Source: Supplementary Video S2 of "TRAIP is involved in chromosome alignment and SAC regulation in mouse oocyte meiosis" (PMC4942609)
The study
The authors inject siRNA against TRAIP, a RING-type E3 ubiquitin ligase previously studied in mitotic cells, into immature oocytes from ICR mice, and test what the protein does during meiotic maturation in culture.

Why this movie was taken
It is the TRAIP-siRNA half of a live-imaging pair; Supplementary Video S1 is the control. The file itself has only a bare caption; the treatment is taken from the text and the file order. Oocytes were injected at the germinal vesicle (GV) stage, held there for 24 h with milrinone, then released and cultured. A single oocyte is shown in one panel. DNA is stained with Hoechst 33342 (blue); there is no spindle or membrane marker. Spinning disk confocal, 20x objective; the methods state one image every 5 min for 10 h, but this file has 96 frames. No clock or scale bar is visible in the first and last frames.

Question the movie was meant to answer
How do the chromosomes move and arrange themselves over time during maturation of an oocyte given TRAIP siRNA?

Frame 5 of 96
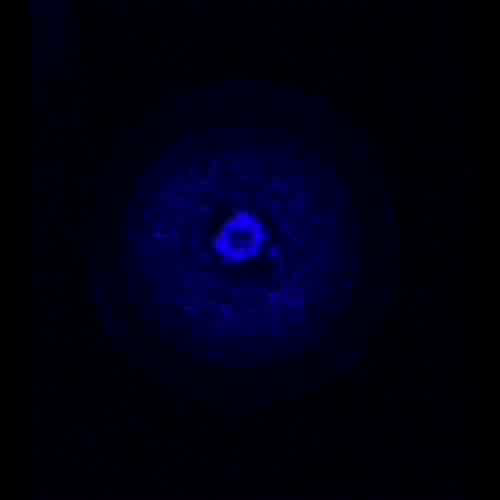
This is a fully grown mouse oocyte arrested in prophase I, its replicated homologous chromosomes still paired inside the large nucleus called the germinal vesicle. High cAMP normally holds CDK1 inactive, and milrinone sustains that block. Once it is washed out, CDK1-cyclin B activity rises, the nuclear envelope breaks down and the chromosomes condense into bivalents. Microtubules then build a spindle without centrioles, bring the bivalents to a metaphase plate over several hours, and separate homologues, half going into a small polar body. The spindle checkpoint normally delays that separation until kinetochores are attached. The experiment asks whether chromosomes still gather and align on schedule when TRAIP, a ubiquitin ligase, has been targeted by siRNA during the 24 h hold.

The oocyte still appears to be at the germinal vesicle stage. Hoechst-stained chromatin forms a closed ring around an unstained core, the nucleolus: the "surrounded nucleolus" configuration, which in other work marks transcriptionally silent oocytes competent to mature. The darker zone around the ring is probably nucleoplasm excluding the faint cytoplasmic signal, suggesting an intact envelope, though no membrane marker confirms it. A small separate spot beside the ring is probably chromatin near the nuclear periphery. Individual bivalents are not yet resolved.

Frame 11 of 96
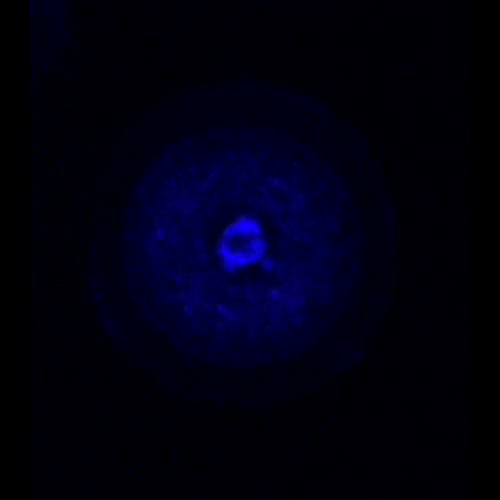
The oocyte still appears to be in prophase I, about 30 minutes on if the stated 5-minute interval holds. Its chromatin remains wrapped around an unstained core, so the nucleolus has probably not yet disassembled. In other mouse oocytes, rising CDK1 activity dissolves the nucleolus around envelope breakdown, and the ring then collapses into separate bivalents. Neither step is visible here, and the dark zone beside the chromatin persists, consistent with an intact nucleus.

The chromatin shell is not static: its outline shifts gradually, with a lobe becoming more prominent on one side, and by now the shell is thicker at one end and less even. This could be early condensation, but slow rotation of the nucleus or a shift in focal plane would look similar. The small satellite stays close to the shell and at times seems joined to it by a faint bridge, supporting its identity as chromatin. Nothing yet bears on TRAIP's role in alignment.

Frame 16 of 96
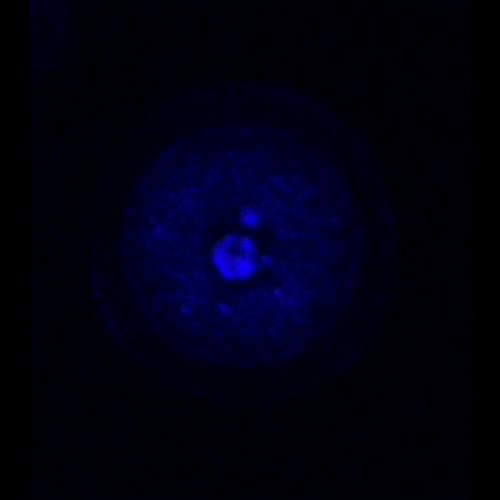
The oocyte's perinucleolar chromatin is now reorganising, probably as it condenses toward envelope breakdown. The lobe noted earlier drew out into a tail, became beaded, and now lies apart as a compact spot, a second satellite. It stayed roughly in place while the main shell moved away by about a third of its own diameter, so this chromatin may be held at the nuclear periphery, perhaps as a pericentromeric cluster, with any remaining link too thin or out of plane to see. The original satellite is a different piece: it touched the shell, came apart again on the other side of it, and is now dim.

The shell has broken into unequal bright patches, and its unstained core has shrunk. That fits chromatin closing in on a disassembling nucleolus, though rotation within the nucleus could bring a different face of the shell into view. The cytoplasm barely moved, which argues against whole-oocyte rotation or a large focus shift. The dark zone persists, so envelope breakdown remains unproven. Individual bivalents are still unresolved, and this scatter precedes any visible alignment, so it cannot yet be attributed to TRAIP siRNA.

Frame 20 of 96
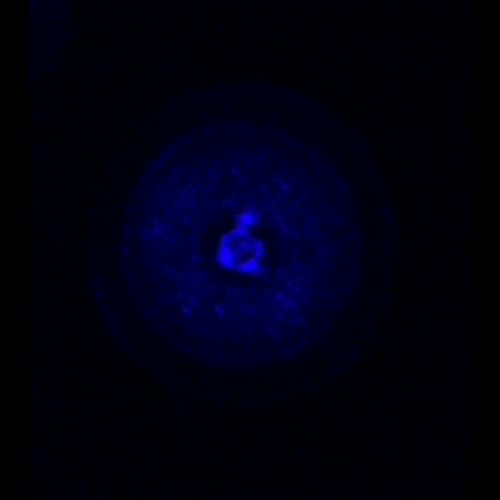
The oocyte's chromatin is still organised around the nucleolus, but it is becoming coarser and more strand-like, probably as prophase chromosomes condense before envelope breakdown. Over about 20 minutes at the stated interval, the shell moved part of the way back toward the lobe-derived satellite, which held its position, and a thick chromatin bridge now joins them. This supports a continuous strand running from the nucleolar surface to an anchor, perhaps at the nuclear periphery. The original satellite, on the shell's other side, brightened early, met the shell and now forms a projecting corner, so two separate chromatin arms probably extend outward from the nucleolus.

The unstained core is wide again, so its earlier shrinkage was probably a different section through the shell rather than nucleolar disassembly. The shell's back-and-forth movement fits jostling by cytoplasmic actin: in other mouse oocytes, moving actin-positive vesicles push on the nucleus (PMC7054987). Rotation or focus changes could contribute, but the surrounding cytoplasm did not shift. The dark zone still surrounds the chromatin, consistent with an intact envelope, and alignment has not begun.

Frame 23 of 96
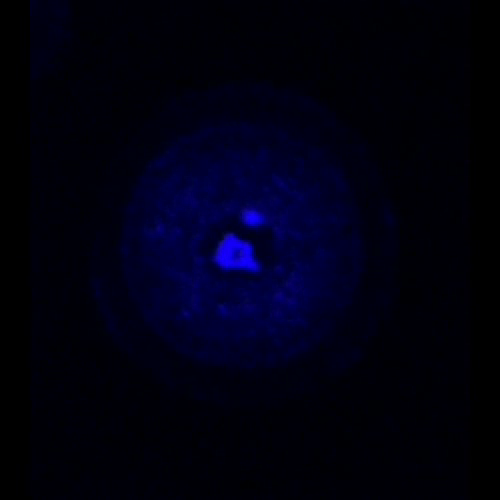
The oocyte's chromatin is now probably collapsing inward as the nucleolus dissolves, and the envelope may already be giving way. In another Hoechst series of surrounded-nucleolus oocytes, the ring closed in within about 8 minutes, together with envelope breakdown (PMC4016838). Here, over about 15 minutes at the stated interval, the open shell first thickened, then closed in quickly, leaving a compact, brighter mass around a tiny unstained core. The core looked small once before and reopened, so a grazing section remains possible, but the rise in Hoechst signal together with the smaller overall outline makes real compaction more likely this time.

The bridge to the satellite was lost early. A stub stayed on the shell's near side and was then absorbed into the mass, as if the strand had parted or retracted, though it may have left the focal plane. The satellite rounded up and stayed at the rim of the dark zone, strengthening the idea that it is chromatin held at the nuclear periphery.

That zone was at its widest and darkest just before the collapse, but its visible area then fell by about a third in the last 5 minutes, although the shrinking chromatin should have uncovered more of it. Nucleoplasm and cytoplasm are therefore probably starting to mix. No spindle-driven alignment can be inferred.

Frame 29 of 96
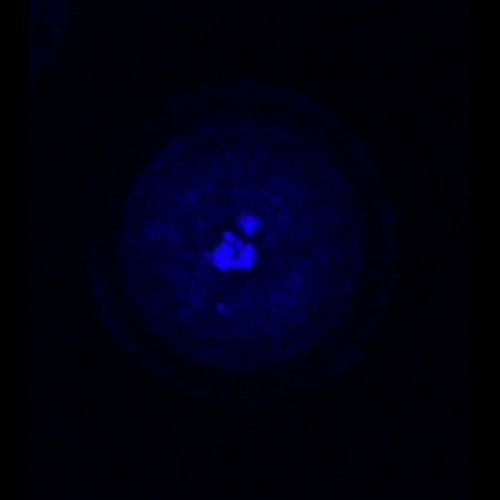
The oocyte has now probably broken down its germinal vesicle envelope and entered prometaphase I. The dark nuclear zone more than halved within the first 5 minutes of the interval and was gone by about 10 minutes, filled by the faint cytoplasmic signal, as expected if nucleoplasm and cytoplasm are mixing. There is no envelope marker to confirm it, but this dates breakdown to about 25 minutes before this frame, at the stated interval.

The chromatin closed into a nearly solid mass in the same first 5 minutes. It then split open along a cleft on the side facing the satellite, leaving lobes joined at their base and a thin, beaded arm. The cleft does not look like the old round nucleolar core returning, so condensing bivalents, or clumps of them, are probably starting to separate from one another.

The satellite drifted inward as the dark zone disappeared, narrowing its gap to the mass. This fits release from a peripheral anchor, perhaps helped by early microtubules or actin gathering stray chromosomes. No plate has formed, and without the control this clustering cannot be linked to TRAIP.

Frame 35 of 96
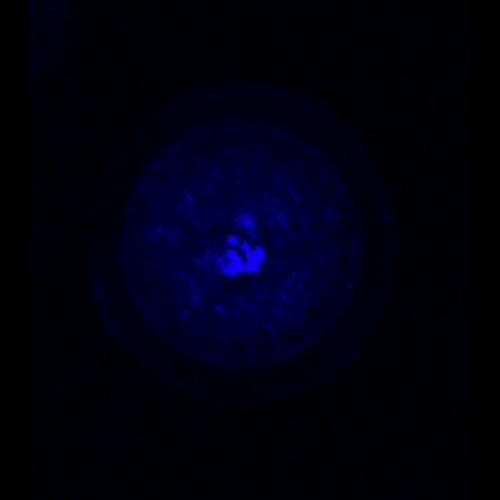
The oocyte's chromatin is continuing to individualise, as expected in early prometaphase I. Over about 30 minutes at the stated interval, the cleft deepened and the mass became several blunt fingers joined at one base. Mouse oocytes have 20 bivalents, so each finger is probably a clump that is still condensing and loosening from its neighbours.

The beaded arm parted early: its tip rounded into a separate spot that stayed near its old position while the main mass slid away from it by roughly a fifth of its own width. Cytoplasmic spots shifted much less, so the chromatin itself moved, perhaps pushed by early microtubules or actin, neither of which is labelled.

The satellite's earlier approach has not continued. Its gap to the mass is slightly wider, and its gradual dimming probably means it is leaving the focal plane. In other mouse oocytes, bivalents are still unaligned this early, so the scatter alone does not indicate a TRAIP defect.

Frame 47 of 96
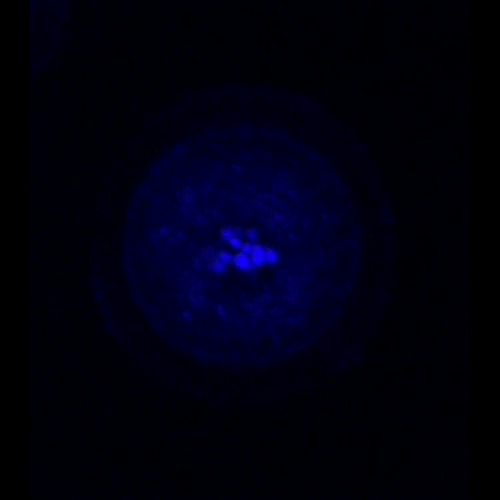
The oocyte is progressing through prometaphase I, with its chromatin resolving into rounded units and probably being gathered by a forming spindle. Over about an hour at the stated interval, the blunt fingers gave way to a cluster of beads, each probably one or a few condensed bivalents, although fewer than 20 are distinguishable.

The satellite moved inward during the first half hour, appeared as two spots and joined the cluster's edge, so my suggestion that it was leaving the focal plane now looks wrong. The cluster then spread sideways to roughly a third more than its earlier width, while its depth, counting the satellite, shrank by a similar fraction. This resembles the prometaphase belt described in other mouse oocytes, in which chromosomes slide over a still rounded spindle to the rim of its future equator (PMC12457643), though rotation could contribute.

A darker area flanking the chromatin may be spindle territory excluding organelles, but no microtubule marker confirms this. Several beads remain off the main band; roughly two hours after probable envelope breakdown, that is still compatible with normal alignment.

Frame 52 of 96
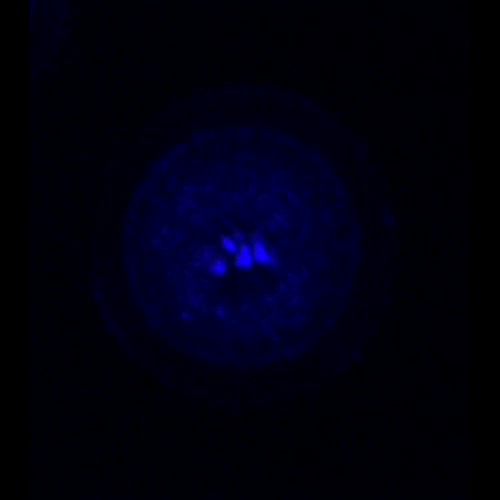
The oocyte remains in prometaphase I, its bivalents probably regrouping as spindle microtubules take hold of them. The cluster changed little for about 10 minutes at the stated interval. Over the next 15 minutes, the main band split into two wedge-shaped masses, the adjoining beads merged into a short rod, and the pair at the far end became one rounded clump.

The wedges lengthened across the band rather than along it. If the band lies across a forming spindle, this could be bivalents being drawn toward opposite poles as their kinetochores attach. Each wedge is probably several overlapping bivalents, however, so rotation or a shift in focal plane could produce the same shapes and hide others, such as the small bead that faded.

The group is no narrower, and gaps now separate its clumps, weakening my reading of a consolidating belt. The organelle-poor zone persists mainly on one side. This is still early enough for normal alignment, so it does not establish a TRAIP effect.

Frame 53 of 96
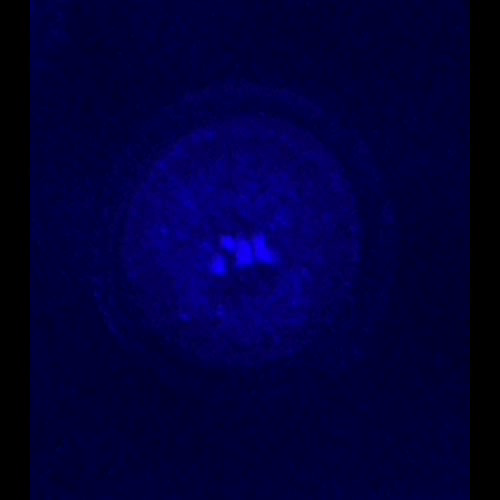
The oocyte remains in prometaphase I, and its bivalents have barely rearranged over this single step, about 5 minutes at the stated interval. The same four chromatin groups keep their order and approximate positions: two large masses, the short rod beside them and the outlying clump. Whatever forces the spindle is probably exerting have neither gathered them into a plate nor separated them further.

The rod looks blunter and now touches the neighbouring mass, while the outlying clump is slightly longer. Bivalents tilting or shifting could do this, but the whole image brightened at once, including the medium outside the oocyte. That points to a change in exposure or display, which can make gaps look filled, rather than to extra DNA staining or chromatin joining. The organelle-poor zone remains beside the masses, so the suspected spindle territory persists. Nothing here strengthens or weakens a TRAIP effect.

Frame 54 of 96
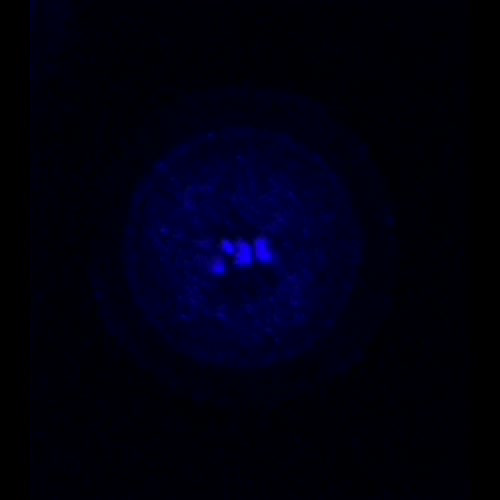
The oocyte is still in prometaphase I, and its bivalents held their arrangement over this step, about 5 minutes at the stated interval. The same two large masses, short rod and outlying clump keep their order and spacing, so the chromatin was neither gathered into a plate nor pulled further apart.

Signal fell everywhere at once, including in the medium outside the oocyte, which confirms that the earlier brightening was an imaging change. With it gone, a narrow gap reappears between the rod and its neighbouring mass, so their apparent contact was probably glare rather than bivalents meeting. The outlying clump also looks shorter and fainter at one end, which the same dimming could explain.

The organelle-poor zone beside the masses remains, bordered by granular cytoplasm, so it is not a product of the brighter exposure. It still fits a spindle region, though microtubules are unlabelled. A pause this short says nothing about TRAIP.

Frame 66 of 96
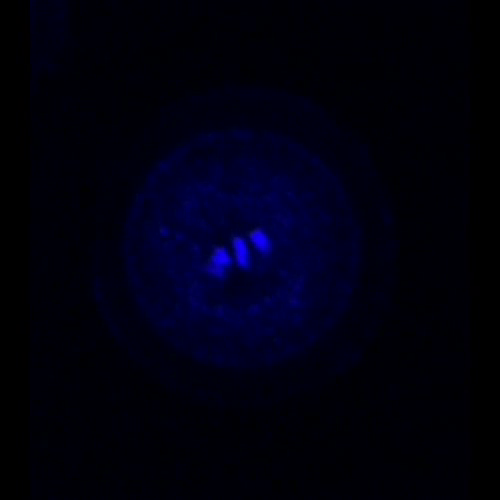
The oocyte's bivalents are probably being brought into a more ordered array by the spindle in late prometaphase I. Over about an hour at the stated interval, the short rod first bridged to its neighbouring mass, then fused with the outlying clump while still bridged, and only later parted from the mass. Four irregular groups became three bodies in a row within about 20 minutes. The far wedge meanwhile rounded into a compact ball, then lengthened again, and by the end all three are bars lying across the row, as expected if bivalents are attached toward opposite poles and stretched along the spindle axis.

The row tilted by roughly 15 degrees while the bulk cytoplasm barely moved, so the chromosomes probably turned as one linked assembly, perhaps with their spindle. The organelle-poor zone persists on one side, and for part of the interval the cytoplasm on the opposite side was also slightly depleted, as expected if two half-spindles flank the row.

The row has not shortened, its gaps remain, and fainter chromatin projects from one end. This is not yet a compact plate. About three and a half hours after probable envelope breakdown that is normal: in one Hoechst series the plate appeared some five hours after breakdown (PMC4016838). Bivalents outside the focal plane could also be missed.

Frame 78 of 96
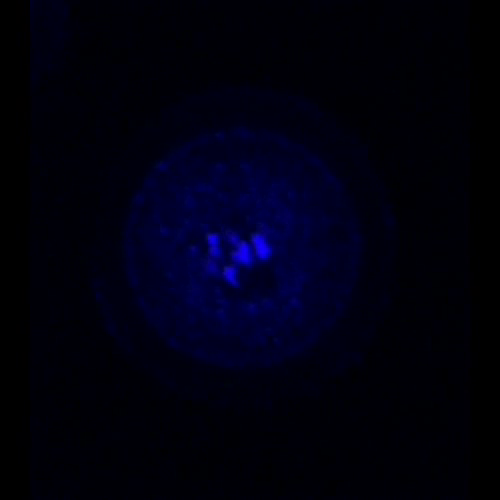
The oocyte's chromosomes have become less ordered, so the row I read as maturing toward a plate did not hold. Over about an hour at the stated interval, the end bar opposite the most stable one lengthened and split within 20 minutes, while the middle bar briefly shed a small bead toward the organelle-poor zone. A slim rod then lay apart beside that zone, while the rest briefly regrouped into three bars. In the last 20 minutes that end broke up again into separate beads, and one of them apparently joined the rod, which thickened. The middle bar became a wedge with a fainter projection. The chromatin's spread across the row nearly doubled, and close to a quarter of the signal now lies well off its axis, against almost none before.

The far bar kept its place and tilt, which argues against whole-oocyte drift, though local tilting or depth changes could expose other bivalents. Probably some bivalents have unstable or incorrect kinetochore attachments and are moving along the spindle. Two matching sets have not formed, so this does not look like anaphase.

Roughly four and a half hours after probable envelope breakdown, a plate is not necessarily due: one series puts it at about five hours (PMC4016838). Losing order already gained is more suggestive of a congression problem than lateness would be, but one oocyte without its control cannot tie it to TRAIP.

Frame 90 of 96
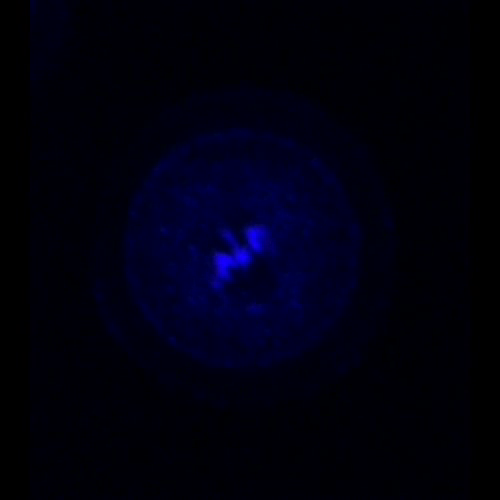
The oocyte's bivalents are congressing again: much of the recent scatter was reversed, which weakens that hint of a congression problem. Within about 25 minutes at the stated interval, the scattered beads and the slim rod were bridged, then drawn into one clump. Over the next 10 minutes or so this clump met the middle mass, forming a nearly continuous oblique band. The band then steepened by roughly 20 degrees while the cytoplasm stayed put, so the assembly probably turned, although rearrangement at its ends contributed.

The gain was incomplete. The far bar, until now the most stable, opened into two beads and then closed into a broad wedge. A faint arm still projects from the middle mass, away from the organelle-poor zone, and a small bead trails at the opposite end. These are probably bivalents still off the plate, perhaps changing or correcting kinetochore attachments, though tilt could produce similar shapes.

The band lies along the edge of the organelle-poor zone, as expected if that is one half of the unlabelled spindle. Roughly five and a half hours after probable envelope breakdown, no anaphase or polar body is visible, which is within normal timing: anaphase came about seven and a half hours after breakdown in one series (PMC4016838). The plate remains uneven, but a TRAIP effect cannot be judged without the control.

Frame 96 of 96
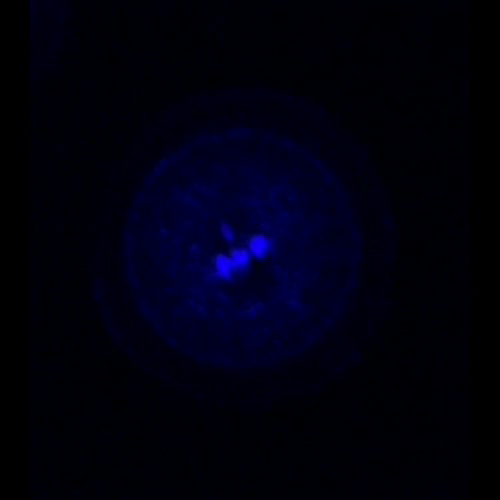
The spindle is probably still drawing the oocyte's bivalents toward a plate, but at least one chromosome is left off it. Over about 30 minutes at the stated interval, the far wedge rounded up and settled toward the row, closing most of its gap to the middle mass. The small trailing bead faded, either joining the row or leaving focus. Three compact masses now form a straighter line beside the organelle-poor zone.

The faint arm thinned at its base and, only in the last 10 minutes, became a separate rod. The rod shifted away from the row by roughly a fifth of its own length while the middle mass edged the other way and the cytoplasm stayed still, so the two really moved apart. It is therefore probably one or a few unaligned bivalents that had overlapped or been linked to that mass. Its long axis lies across the row, perhaps under spindle tension or being drawn toward one pole.

The recording ends with uneven alignment and no visible anaphase or polar body, roughly six hours after probable envelope breakdown. That is a little past the mean time of plate formation in one normal series but well short of its mean time of anaphase (PMC4016838), so arrest cannot be inferred. Repeated loss and recovery of order fits unstable attachments, but a TRAIP effect requires the control and more oocytes.

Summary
A mouse oocyte leaves prophase arrest when CDK1 activation breaks down the germinal vesicle and condenses its chromosomes, which an acentrosomal spindle then aligns. The first four frames are blank, so times below run from the first image (frame 5). At 5-minute intervals the recording then spans about 7 h 35 min, not the stated 10 h, so times are provisional.

For about 1 h 15 min (to frame 20), this oocyte's chromatin surrounded its nucleolus and shifted within a probably intact nucleus. It compacted by 1 h 30 min (frame 23), and the dark nuclear zone filled between about 1 h 25 and 1 h 40 min (frames 22 to 25), probably marking envelope breakdown. The mass opened into fingers, then beads by 3 h 30 min (frame 47), as bivalents individualised. An unlabelled spindle probably then drew them into three bars in a row at 5 h 05 min (frame 66). That order broke down by 6 h 05 min (frame 78) and partly returned by 7 h 05 min (frame 90). At the end, three masses formed a row with one rod lying off it. No anaphase or polar body was visible.

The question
The movie answers the descriptive question partly. In this oocyte, the chromosomes condensed from a perinucleolar shell (frames 5 to 29), separated into clumps and beads (frames 35 to 47), then approached alignment by gathering, scattering and regathering (frames 52 to 90). They formed an uneven row but no compact plate, and a rod had just come off it at frame 96, roughly six hours after probable envelope breakdown. In one series of normal surrounded-nucleolus oocytes, the plate appeared about five hours after breakdown and anaphase about seven and a half (PMC4016838).

The control movie (S1) shows one oocyte whose chromatin is already past the nuclear-ring stage when first clearly in focus. Its chromosomes stay scattered until about frame 50, form a row by about frame 54, and keep it until frame 96, with passing curves and an occasional end bead; it too shows no visible anaphase. By the same shape measure, its row was about four times longer than deep between frames 54 and 90. The TRAIP-siRNA oocyte's row reached only about 2.8, fell to 1.6 at frame 78 and recovered to about 2.6. This direction fits poorer or less stable alignment after TRAIP siRNA, but it compares one oocyte with one, not matched in time from breakdown, focal plane or display scale. Tilt or focus changes could mimic some of it. More oocytes, 3D data and proof of depletion are needed, and neither arrest nor segregation outcome is shown.

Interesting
1. A chromatin satellite drawn out from the main shell stayed near the nuclear rim while the shell moved, drifted inward as the nuclear zone disappeared, and later joined the cluster (frames 16 to 47). Pericentromeric chromatin may be tethered to the envelope until breakdown. Moderate confidence that it is chromatin, low for the tether. Test: image lamin and centromere markers in control oocytes.

2. Chromosome order was gained, lost and partly regained (frames 66 to 90), a relapse not matched by the control oocyte once its row had formed. Kinetochore attachments may be unstable or undergoing correction. Fairly confident in the rearrangement, low in its cause. Test: image kinetochores and microtubules in 3D, assay cold-stable attachments, and compare with control and siRNA-resistant TRAIP rescue oocytes.

3. The final rod separated from the middle mass in the last 10 minutes and moved slightly away from the row (frames 94 to 96). It may be a bivalent drawn toward one pole, or stretched between opposing attachments. Fairly confident that it is off the row, low on the mechanism and on whether it would stay off. Test: track kinetochores and poles through anaphase, with a MAD2 reporter, then count chromosomes in the resulting eggs.

